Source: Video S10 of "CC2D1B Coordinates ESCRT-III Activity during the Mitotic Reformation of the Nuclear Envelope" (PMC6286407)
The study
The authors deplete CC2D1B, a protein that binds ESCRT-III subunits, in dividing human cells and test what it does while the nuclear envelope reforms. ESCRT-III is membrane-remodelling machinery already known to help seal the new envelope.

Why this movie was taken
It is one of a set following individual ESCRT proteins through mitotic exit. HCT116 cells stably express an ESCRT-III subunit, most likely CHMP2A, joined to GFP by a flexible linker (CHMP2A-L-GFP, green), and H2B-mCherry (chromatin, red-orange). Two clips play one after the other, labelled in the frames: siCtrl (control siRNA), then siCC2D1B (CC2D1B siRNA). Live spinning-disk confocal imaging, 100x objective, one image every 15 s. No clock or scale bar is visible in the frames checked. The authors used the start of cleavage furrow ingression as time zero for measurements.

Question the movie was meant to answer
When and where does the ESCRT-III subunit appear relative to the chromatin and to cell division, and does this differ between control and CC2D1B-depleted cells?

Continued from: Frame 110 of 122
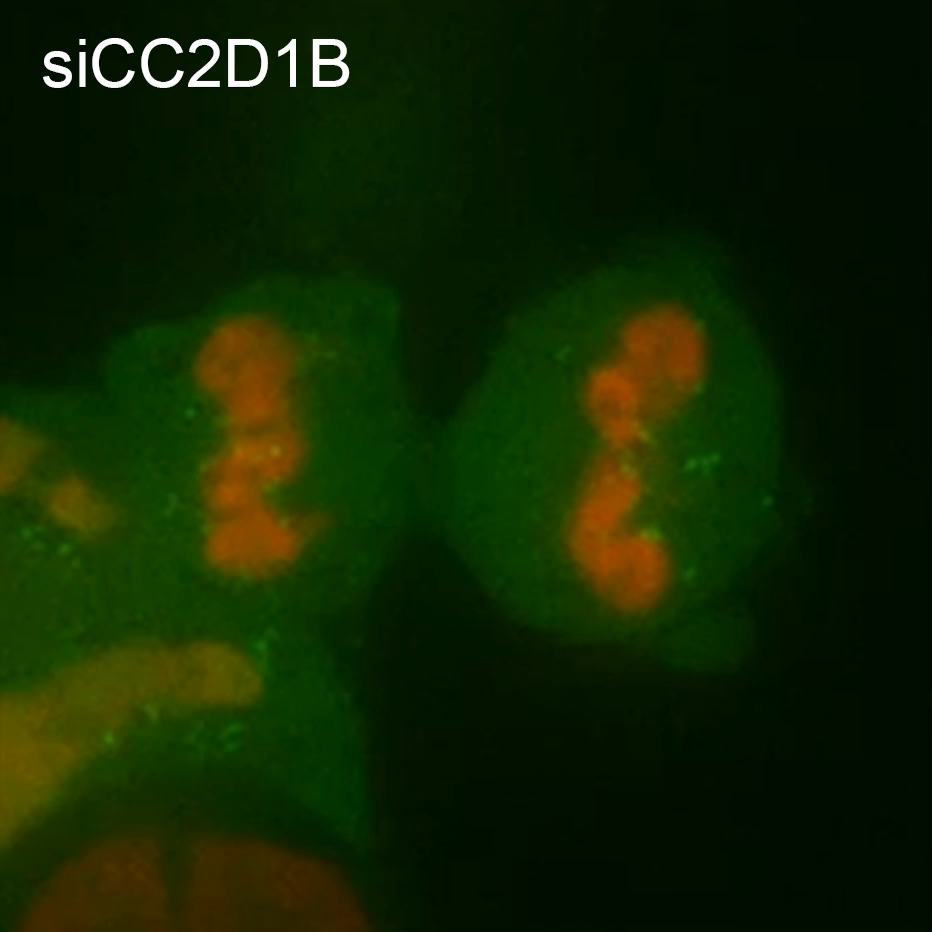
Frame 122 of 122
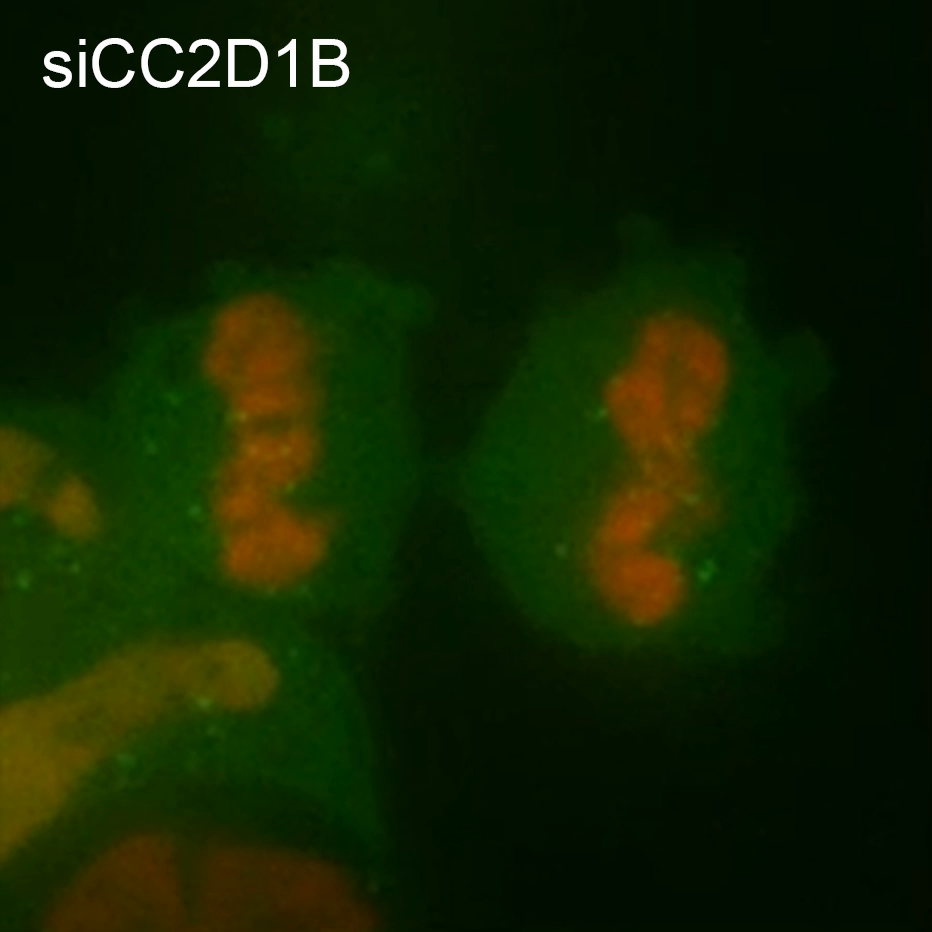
The CC2D1B-depleted daughters are slowly shedding the last ESCRT-III from chromatin while their furrow closes to little more than a faint neck. Dim foci remain in the left mass's clefts, and faint streaks persist at the right mass's centre about eleven minutes after recruitment began. Compared like with like, the control's faintest trace was gone after about eight and a half minutes. The tail is still unfinished 12–13 minutes after furrow onset, about when the control's trace disappeared, so the clearer difference from the furrow clock is the early start. Core sites may clear slowly because microtubules or unsealed holes linger there.

Brighter clusters shift near the right mass's pole-facing hollow and are probably endosomes rather than envelope sites. H2B-mCherry now appears across that mass's central gap, supporting lobes joined outside the earlier plane, and the left arm has largely merged into its lobe. Both nuclei stay lobed, but they are decondensing: chromatin in this plane has broadened by about half since frames 82–86 and dimmed, much as in the control, so nuclear expansion is not visibly blocked. This pair fits CC2D1B restraining early assembly, but late furrowing and cell variation remain alternatives, and sealing was never measured.

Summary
As these HCT116 cells leave mitosis, the tagged ESCRT-III subunit moves from a diffuse cytoplasmic pool into foci on chromatin, then disperses. Other work places such foci at holes in the reforming nuclear envelope, where they help seal membrane before VPS4 recycles them; membrane, microtubules and VPS4 are unlabelled here.

Times assume 15 s per frame. In the control, furrowing starts near frames 6–9 and foci appear about four minutes later, around frames 23–24, when the equator is half closed. They peak at frames 29–31, stay prominent through frame 37, mostly on central chromatin, and the last fade by about frames 50–57. The nuclei then broaden as chromatin decondenses.

In the CC2D1B-depleted cell, furrowing starts near frames 70–73. Faint foci appear at frames 76–77, one to two minutes later, with the equator still nearly full width. They are widespread by frames 81–86, concentrate in central clefts by frame 94, thin from about frame 98, and persist dimly at frame 122, about eleven minutes after they appeared. Furrowing is slow. The nuclei remain lobed, but their chromatin broadens by about half, much as in the control.

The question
The movie answers this partly. ESCRT-III appears on chromatin after furrowing begins in both cells, first at the chromatin edge and then mainly in its central region. It arrives about four minutes after furrow onset in the control (frames 6–9, 23–32) but one to two minutes after it in the depleted cell (frames 70–77, 81–94). It also lingers longer there: about four minutes above half its peak against three, with a dim tail to frame 122. The reference matters. Timed from a matched chromosome separation in anaphase, foci come at about three and a half minutes after depletion against four and a half, so most of the offset reflects late furrowing. One cell per condition cannot establish an effect of depletion, and sealing was not measured.

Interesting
1. The depleted cell furrows late and slowly: its equator keeps three fifths of its width at frame 94, while the control is nearly divided at frame 32. The study's companion movies of CHMP7 and CHMP4B show the same contrast, with foci appearing at a similar number of frames after each clip's early-anaphase start in both conditions. CC2D1B might influence cytokinesis, so a furrow-based clock could exaggerate premature recruitment. The furrow difference recurs in three pairs of cells, but its cause is uncertain. Time foci from anaphase onset in many cells, with siRNA-resistant CC2D1B rescue and an actomyosin marker.

2. Trailing chromosome arms attract ESCRT-III signal on their midzone side in both cells: a row of puncta that becomes a streak beside one control arm (frames 20–28), and a tip focus in the depleted cell (frames 92–96), lost before the arm shortens. ESCRT-III might act on membrane or microtubules at a late arm, or vesicles might be passing; elsewhere it moves from the envelope onto persistent ultrafine DNA bridges [PMC13468122]. Confidence is low to moderate. Image envelope membrane, microtubules and ESCRT-III in 3D, then use correlative electron microscopy.

3. Interphase neighbours in the depleted field show fusion signal over their nuclei at close to the cytoplasmic level (frames 62–122), once the display overlap of H2B-mCherry is allowed for, whereas dense mitotic chromatin largely excludes it. An interphase neighbour in a control-siRNA movie from the same study also has nuclear signal, so this is not evidence of leaky envelopes after depletion. The fusion protein may simply enter nuclei, or out-of-focus cytoplasm may contribute. Confidence is low. Compare control and depleted nuclei using single-label controls, optical sections and an NLS reporter.

